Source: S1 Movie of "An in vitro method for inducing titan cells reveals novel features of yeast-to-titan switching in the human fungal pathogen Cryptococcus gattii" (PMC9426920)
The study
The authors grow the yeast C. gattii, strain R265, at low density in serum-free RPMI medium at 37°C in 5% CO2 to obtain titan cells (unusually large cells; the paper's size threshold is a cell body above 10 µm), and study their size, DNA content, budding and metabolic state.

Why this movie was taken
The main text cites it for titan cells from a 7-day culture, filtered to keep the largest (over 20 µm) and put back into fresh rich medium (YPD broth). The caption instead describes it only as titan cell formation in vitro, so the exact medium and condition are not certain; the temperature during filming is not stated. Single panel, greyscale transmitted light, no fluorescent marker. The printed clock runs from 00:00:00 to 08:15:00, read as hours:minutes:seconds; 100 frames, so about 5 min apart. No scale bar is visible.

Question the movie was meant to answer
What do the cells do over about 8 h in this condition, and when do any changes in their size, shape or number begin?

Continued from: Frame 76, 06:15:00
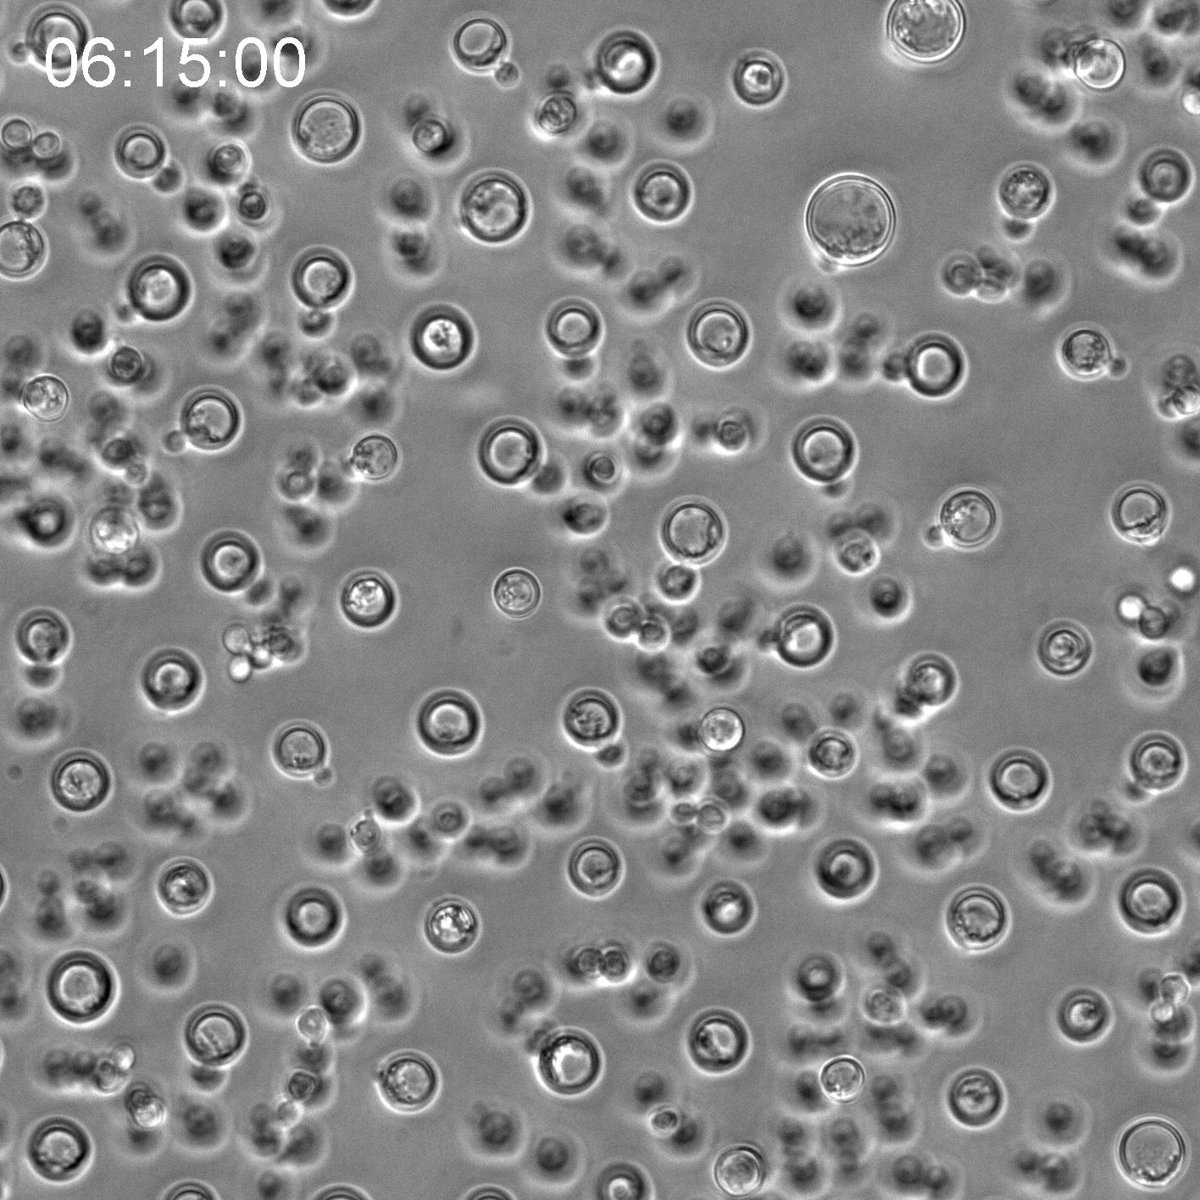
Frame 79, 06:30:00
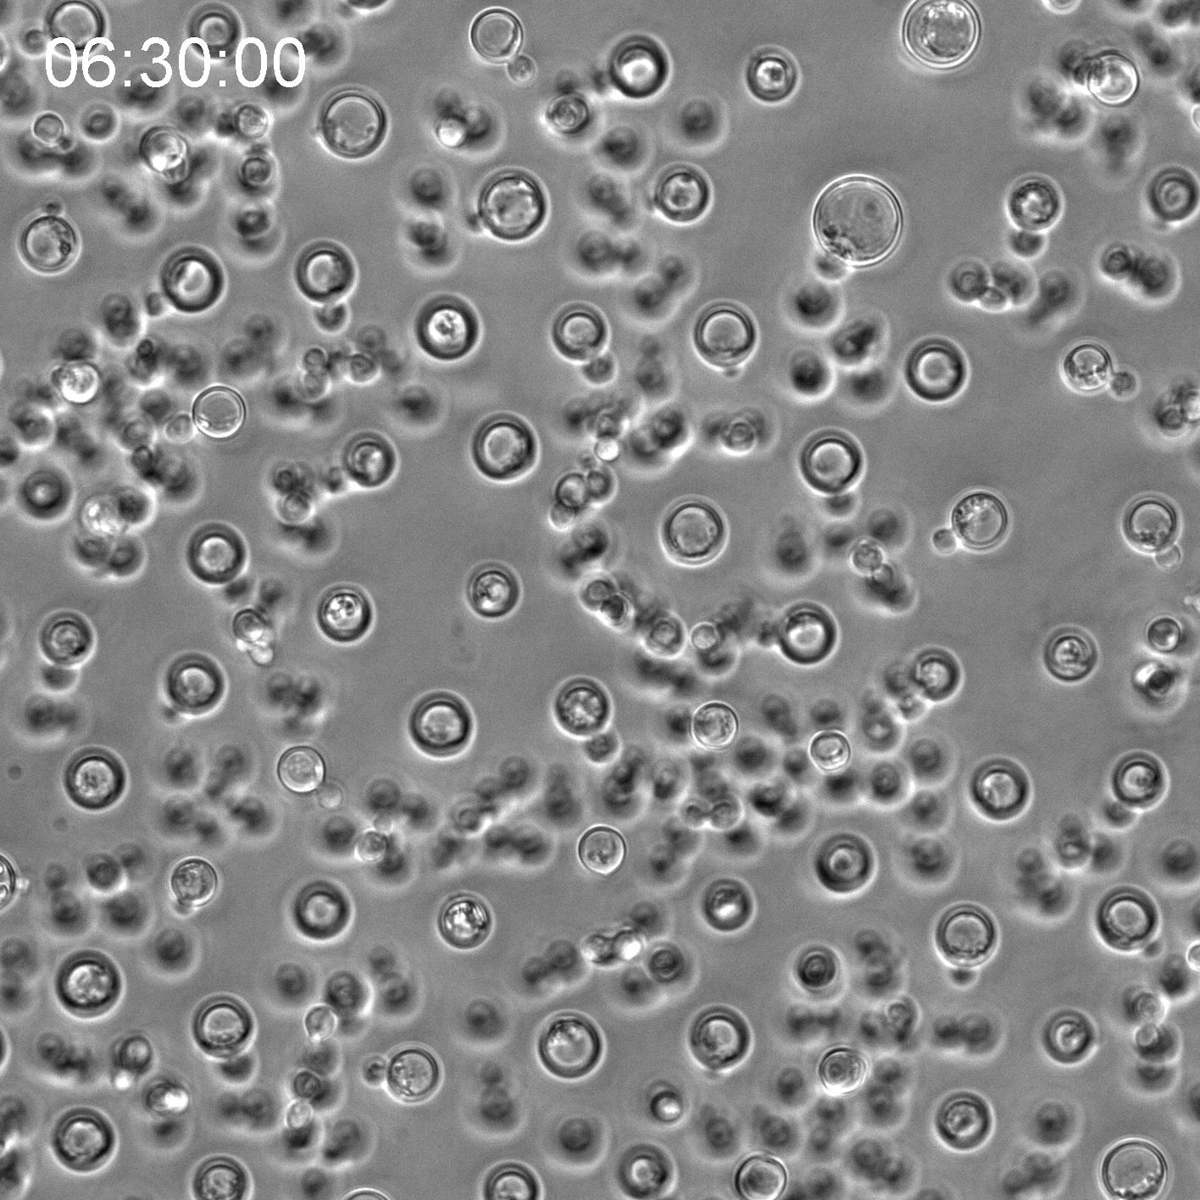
The widest cell has begun a second budding cycle: the faint projection at 06:15 is confirmed, growing steadily into a rounded bud about a third of the mother's width by 06:30. It lies on the side that released the first daughter, so this giant cell probably reuses a wall site as its smaller neighbours do. Her own width stays the same. Dark granules gather beside the neck from 06:20, as they did during the first bud. Cytoplasm or organelles may be concentrating at the growth site, but the earlier persistence after release means a vacuole or rotation could also explain it.

Other mothers remain out of step. Several fairly large cells show new small bumps, and existing buds enlarge. At least two mothers lose their attached bodies by 06:25, probably through septum digestion followed by drift. Small cells gather into longer chains and clusters, though drift as well as division can bring them together.

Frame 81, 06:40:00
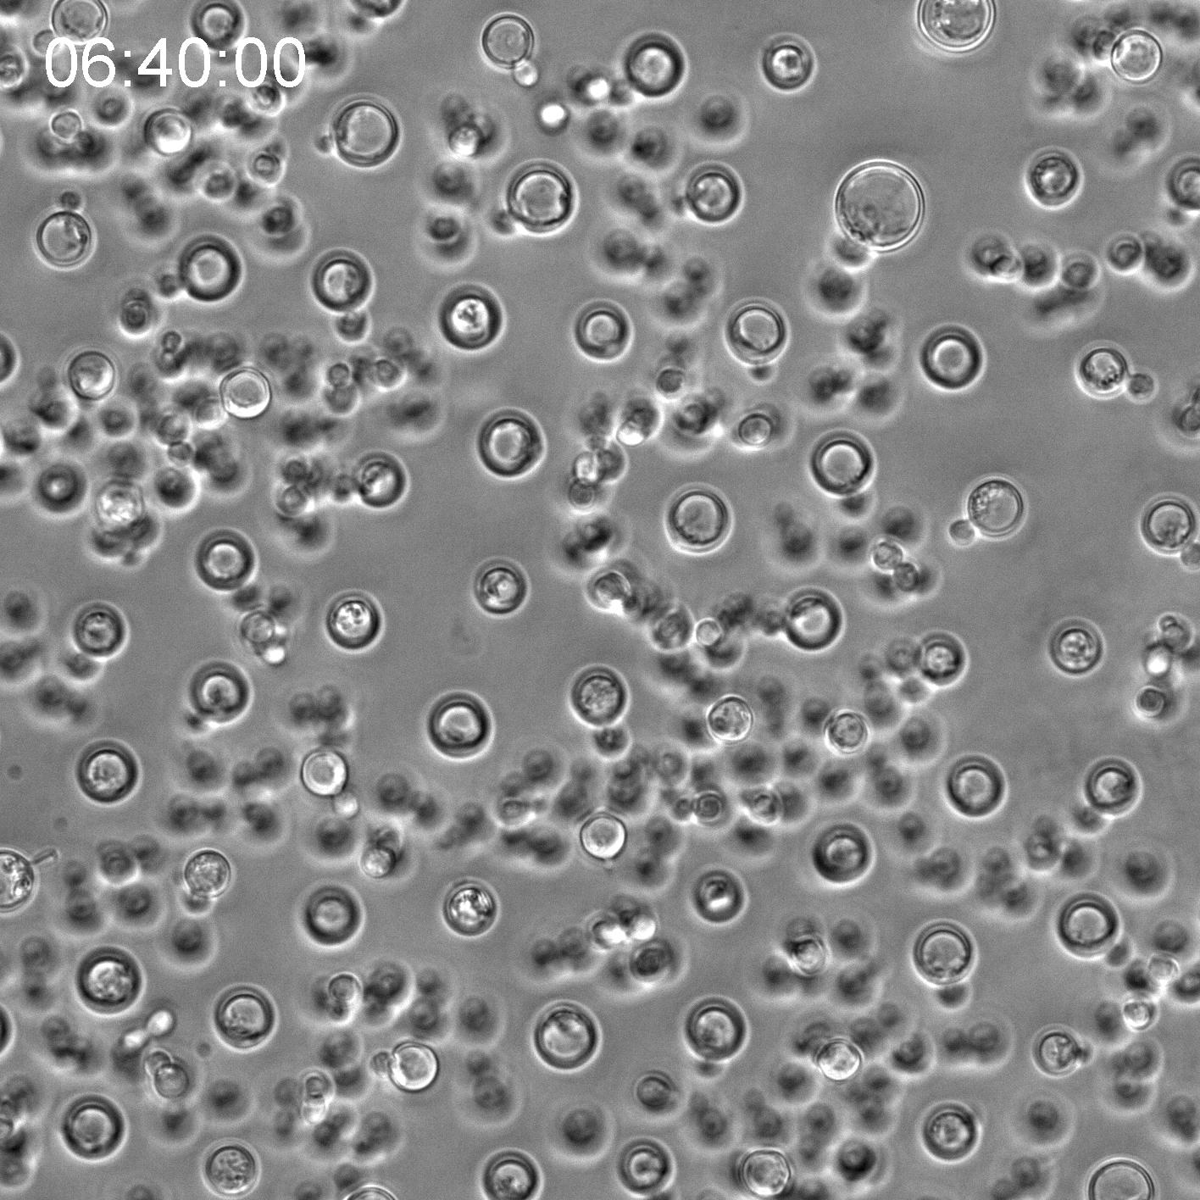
Bud filling and daughter release continue side by side, but some mothers show the first hint of slowing. Two that earlier rebudded within about 15 minutes of a release have now stayed bare for 25 to 35 minutes, and a few others that released between 06:00 and 06:25 also have no new bud. Two medium-sized mothers lose their attached buds in turn, one by 06:35 and another by 06:40, each left with a bare edge; septum digestion probably frees the daughter abruptly and liquid movement carries it away. Over the same ten minutes, small bumps on several fairly large mothers become clearer, rounder buds while the mothers' own widths hold steady, as expected if new wall is still being laid down mainly at one site.

The widest cell keeps its second bud at about a third of her width, with little further enlargement. Its first bud also left at little over a third, so this one may be nearing release size, although the neck is still joined. The granules are dense beside the neck at 06:35 but sparser by 06:40 with the bud still attached. That again argues against steady delivery into the bud, and fits cytoplasm shifting around a large vacuole, or rotation.

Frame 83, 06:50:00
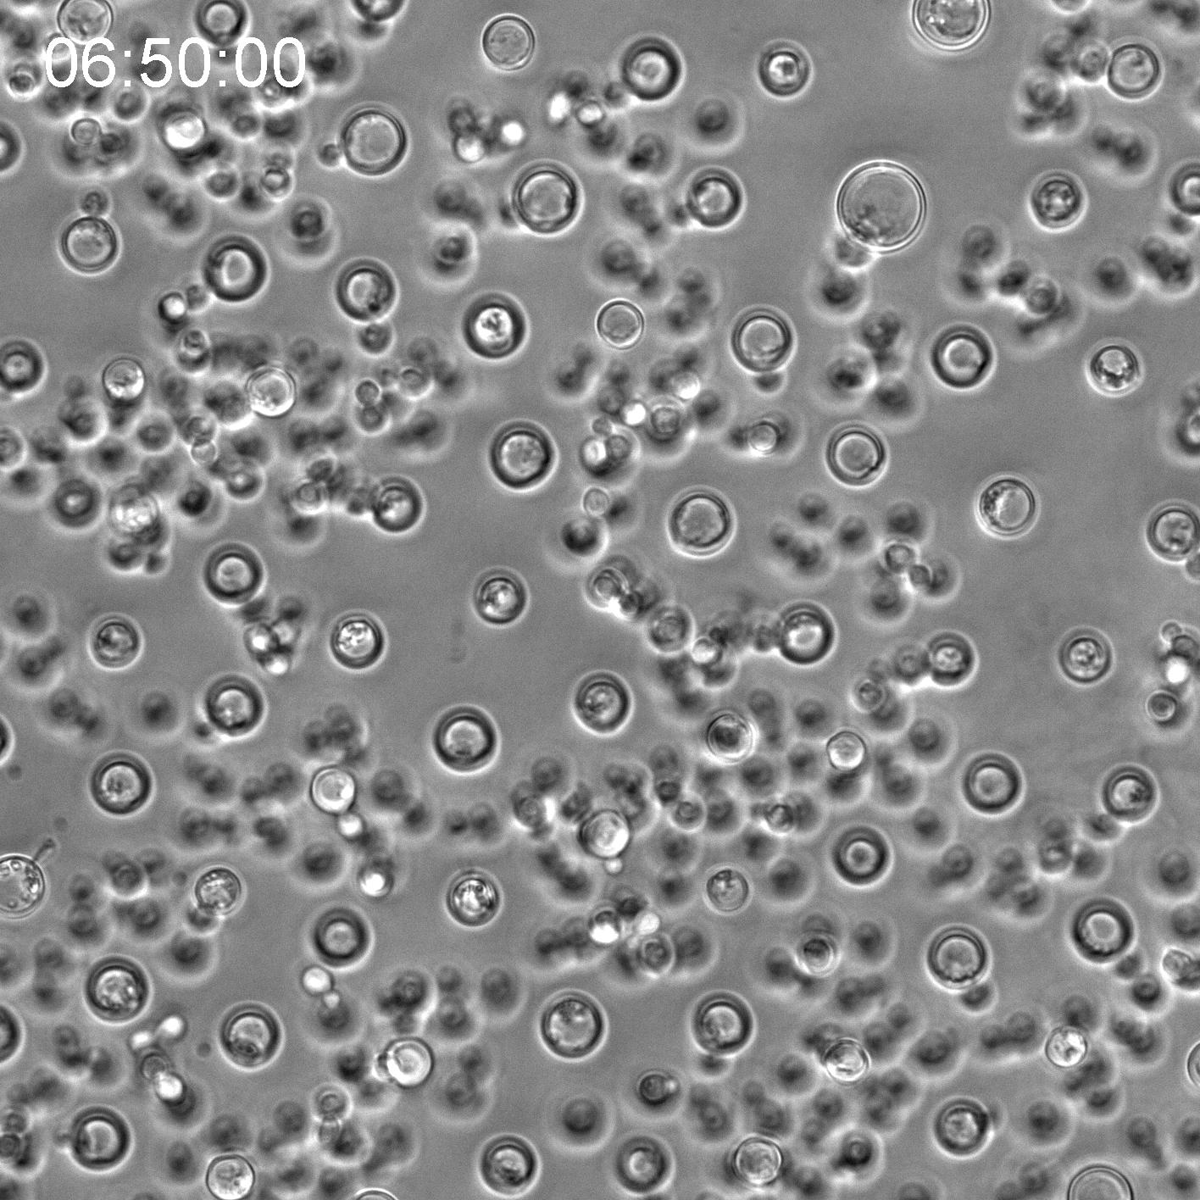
Daughter release dominates these ten minutes. At least four mothers with buds at 06:40 are bare-edged by 06:50: a medium-sized cell has lost its bud by 06:45, while two others, the nearer ones to the widest cell's side of the field margin, still carry theirs at 06:45 and lose them by 06:50. These buds were about a third to half their mother's width. Most of the freed daughters cannot be found beside their mothers, so once the septum is cut they probably drift off or settle out of focus.

Other mothers are at earlier stages: a medium-sized cell's faint bump becomes a small distinct bud, and a fairly large clear cell's bud enlarges while she stays the same width.

The widest cell keeps her second bud, about 35 minutes after it appeared and little changed in size. Her first stayed attached for about an hour, so this is not a stall; reaching near-final size probably precedes nuclear division, septum building and wall digestion, none of which is visible here.

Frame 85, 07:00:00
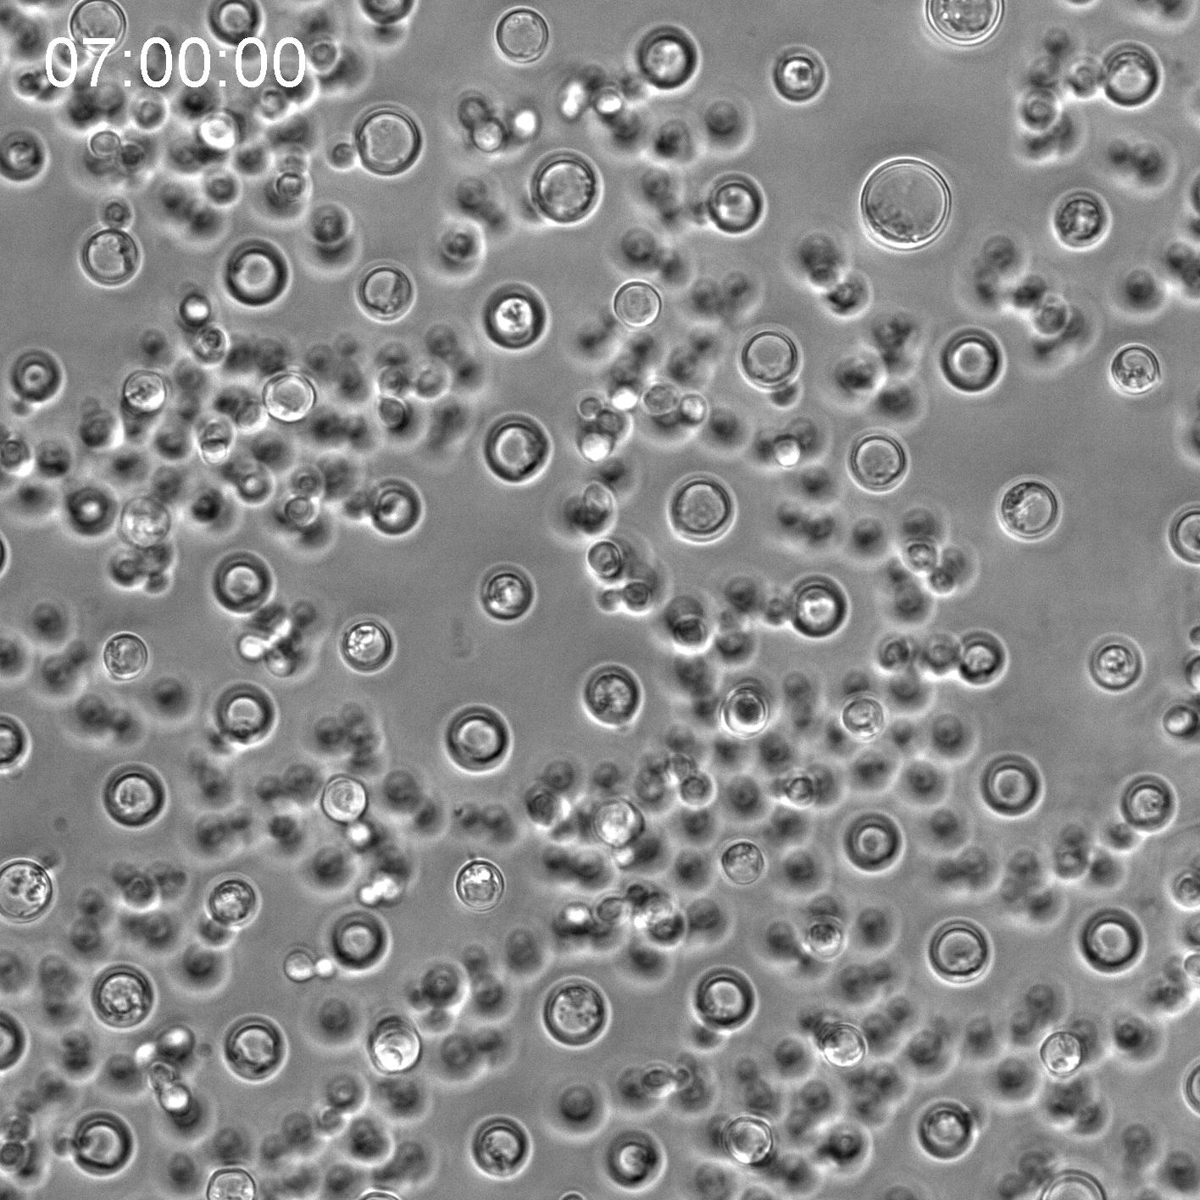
The widest cell has completed a second budding cycle: her bud is still joined at 06:55, but by 07:00 her edge is bare and small out-of-focus bodies, probably including the new daughter, lie clear of that side. About 45 minutes passed from first clear projection to release, against 65 to 70 for the first bud, and the two releases are roughly 70 minutes apart. The faster second round suggests that most of her earlier delay was a one-time re-entry lag, although two cycles from one cell are limited evidence. Her width is unchanged, and granules again remain beside the empty site, as after the first release.

Among the smaller mothers, releases are no longer matched by new buds. About ten of two dozen that can be followed still carry a bud at 06:55, against about fifteen at 06:35, and several have been bare for 45 minutes or more. One medium-sized cell loses its attached bud by 06:55 and another appears bare by 07:00, probably after septum digestion. A previously smooth medium-sized cell shows a tiny new bump at 07:00, possibly the next bud emerging; one frame cannot confirm it.

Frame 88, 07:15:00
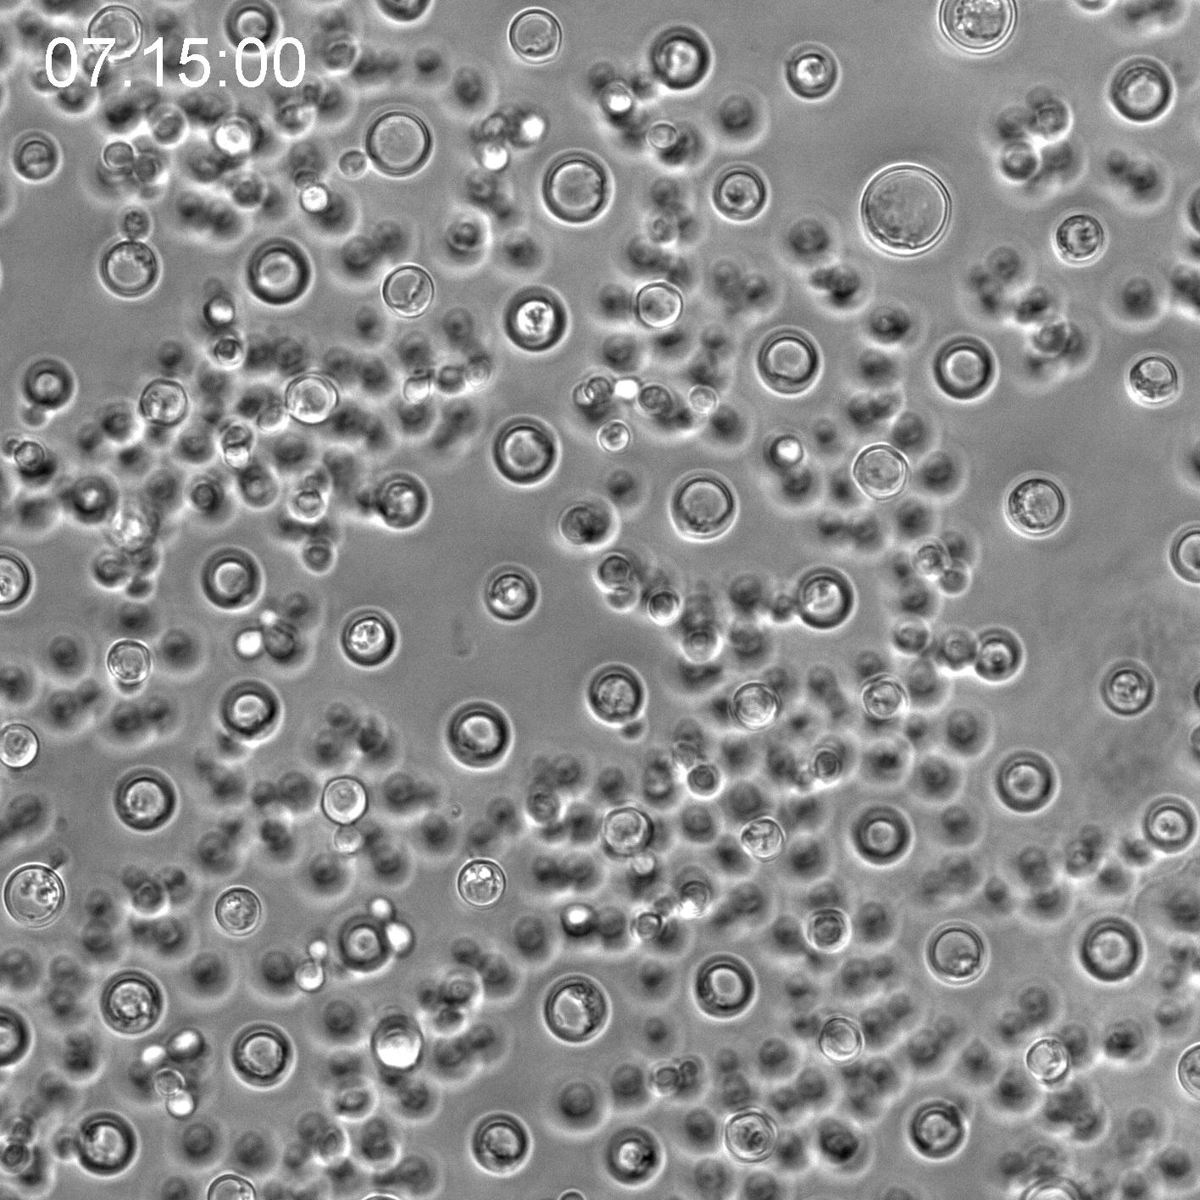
The widest cell is between budding rounds: its edge shows no convincing bud from 07:00 to 07:15, and its width is unchanged. After its first release it took about 25 minutes to show the next projection, so 15 bare minutes is no sign that it has stopped. Granules stay along the same margin without an attached bud, again fitting cytoplasm confined by a large vacuole. Two free cells lie just off that margin, probably her two daughters. From 07:05 one of them has a smaller body beside it that keeps its place through 07:15, probably a bud of its own and most likely on the older daughter, although they changed places too quickly to be sure.

Around her, mothers are finishing cycles faster than they start new ones. The tiny bump on one medium-sized mother at 07:00 is now a distinct round bud, so that was true emergence. A fairly large, clear mother fills her bud to a little under half her width while her own size holds, consistent with wall growth still directed to the daughter. But at least three others with adjoining bodies at 07:00 are bare by 07:15, probably through septum digestion and drift, and only about eight of two dozen followed mothers still carry a bud. Small cells remain in pairs and chains, but drift prevents counting new divisions among them.

